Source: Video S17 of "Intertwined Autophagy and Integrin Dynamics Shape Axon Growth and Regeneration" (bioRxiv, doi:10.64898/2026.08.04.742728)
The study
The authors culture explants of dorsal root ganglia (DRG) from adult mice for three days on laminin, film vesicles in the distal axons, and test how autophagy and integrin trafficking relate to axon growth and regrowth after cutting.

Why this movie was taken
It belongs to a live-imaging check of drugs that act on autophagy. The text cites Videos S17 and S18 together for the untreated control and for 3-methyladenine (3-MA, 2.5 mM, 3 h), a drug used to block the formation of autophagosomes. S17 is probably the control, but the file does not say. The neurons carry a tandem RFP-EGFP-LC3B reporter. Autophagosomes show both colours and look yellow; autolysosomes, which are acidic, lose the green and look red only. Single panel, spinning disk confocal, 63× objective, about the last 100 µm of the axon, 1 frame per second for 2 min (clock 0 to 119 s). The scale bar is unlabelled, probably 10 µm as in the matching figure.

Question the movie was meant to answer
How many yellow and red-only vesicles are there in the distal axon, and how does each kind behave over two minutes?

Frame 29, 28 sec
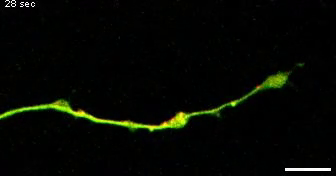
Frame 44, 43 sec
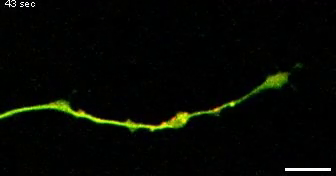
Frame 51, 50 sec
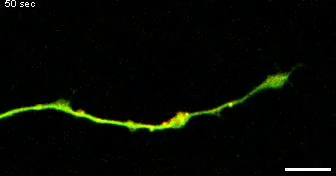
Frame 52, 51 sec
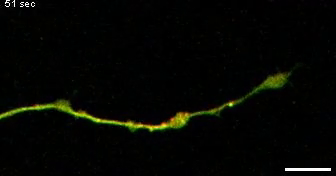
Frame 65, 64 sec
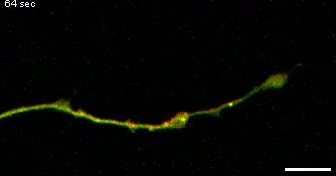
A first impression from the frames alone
An acidified LC3 vesicle seems to patrol the last tens of micrometres of the axon instead of leaving for the cell body. Seen: an RFP-rich spot leaves the growth cone (24-28 s), returns to it (31-36 s) and runs to the swelling (39-46 s). One then appears proximal to the swelling and turns back (53-68 s), goes outward and returns (72-85 s), then runs to the growth-cone neck and back (104-119 s). Outward trips begin about 30-40 s apart, and none of these runs leaves the distal territory. Established: neuronal autophagosomes usually become more persistently retrograde as they mature. Inference: this autolysosome keeps both motor sets active and may serve as a resident degradative compartment. The link across the swelling is not proven, so two or more vesicles could share the runs.

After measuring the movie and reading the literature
One acidified vesicle shuttles along the axon's end
In one cultured sensory axon, one red-only (probably acidified) autophagy vesicle appears to travel about 110 µm back and forth in two minutes behind the growth cone, yet ends only about 10 µm from where it started.

Does a red-only LC3 vesicle go back and forth near this axon's tip, and is it one vesicle? The evidence is one vesicle in one axon; 0 of 5 other movies show an equally clear case, though several are poor tests. Longer filming, photoconversion and lysosome labels, which the wider claim needs, cannot be had from these files.

The motion is real. Kymographs show a red spot leaving the growth cone at 24 s, returning by 36 s, and running to the swelling by 46 s at about 2.2 µm/s. Its green-to-red ratio is 0.15, against 0.66 for a yellow vesicle moving in the same shaft. Drift, channel offset and the brightness step at 50-51 s are too small to explain it.

The spot can be followed through the swelling, inbound to 59 s and outbound at 69-73 s. It turns in mid-shaft, re-enters the swelling, and runs to the growth-cone neck by 109 s. With jitter removed, the path is 107-117 µm with 6-7 turns; net movement is 10 µm toward the cell body. Of three mobile vesicles tracked here, only this one behaves so.

Identity is likely, not proved. Brightness is similar on every run, and shuffled controls score lower. Stricter shifted or reversed controls never match at 47-60 and 66-73 s, but match in 3 of 49 at 46-72 s and 3 of 37 at 84-104 s. Masks were set by hand, and earlier passes with wrong masks failed some tests. I put one vesicle throughout at about 80%.

Opposing motors are a reasonable inference from the reversals. A resident degradative compartment is untested: two minutes cannot separate residence from delay before departure.

The paper plots this axon as the Fig. 8A control, where the runs are faint unmarked lines in RFP. Its table for that figure gives numbers and proportions only. Elsewhere it reports autolysosomes moving both ways and vesicles entering and leaving growth cones. Its 5 µm scoring has no reversing class, so such a vesicle could be filed as retrograde.

Reversals and total-minus-net path are already measured for axonal autophagic vesicles, and a bidirectional class exists. What is left is a vivid single example at a DRG axon tip. Deciding test: total and net path of every red-only vesicle in the authors' 40 control axons, then longer films with one vesicle photoconverted.

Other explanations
1. Two or more similar vesicles exchange inside the swelling (about 20%). For: other red spots in the swelling, weak short gaps, 3 of 37 shifted controls as good at 84-104 s. Against: residents persist and are tracked separately; stepwise passage visible.
2. Registration, bleaching or contrast artefact (under 2%). For: a 0.4-0.5 px offset and a brightness step exist. Against: runs cover up to 22 µm distal to the swelling, most away from the step.
3. A transient phase before leaving for the cell body (about 50%; same trajectory, opposes only the resident-compartment reading). For: net movement is retrograde, film is short. Against: nothing decisive.
4. A lysosome-type carrier that acquired LC3 (about 30%; also compatible with the trajectory). For: outward runs of about 3 µm/s (inference). Against: begins in the growth cone; no marker tests it.
5. EGFP apparently lost through motion between sequential channels (under 5%). Against: red-only also when nearly still (0-24, 109-116 s); no displaced green spot.

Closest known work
Nearest opened: PMC10304398 (passages). It counts directional reversals and total-minus-net run length of axonal autophagic vesicles in human and mouse neurons, raised by hyperactive LRRK2 and explained by dynein-kinesin tug-of-war. Same: reversing LC3 vesicles and the metric. Differs: not the distal tip of an unmutated adult DRG axon. Left as new: one red-only vesicle with 6-7 long reversals reaching the growth cone.
PMC11134632 (passages): LC3 vesicles in rat optic nerve, 85% of movers retrograde, a 'bidirectional or stationary' class for net <5 µm/3 min, average velocities about 0.3-0.5 µm/s. Differs: in vivo, slower averages.
PMC9452499 (search abstract only): ARL8 links lysosomes to kinesin and dynein; a possible mechanism.
PMC9634976 could not be opened. From memory, not opened and so only a lead: Maday and colleagues (2012), bidirectional autophagosomes near the DRG axon tip before sustained retrograde runs.

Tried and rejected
Two tracking passes were discarded: one was captured by the slow resident vesicle, and in the other automatic masks erased the mover. The kept path uses masks from manually read tracks, set after seeing the kymograph. In the discarded a check some continuity tests were not significant (46-52 s 0.37; 66-73 s 0.18; 84-90 s 0.21), and in a check the 68-72 s gap gave 0.18, both with wrong masks or paths. Frame shuffling is a lenient control; the stricter shifted/reversed one was mixed. Outward trips start near 31, 69 and 102 s: three are too few for a period. The second trip turns about 2 µm short of the yellow vesicle, but the third passes it at about 107 s, so it is not a fixed block.

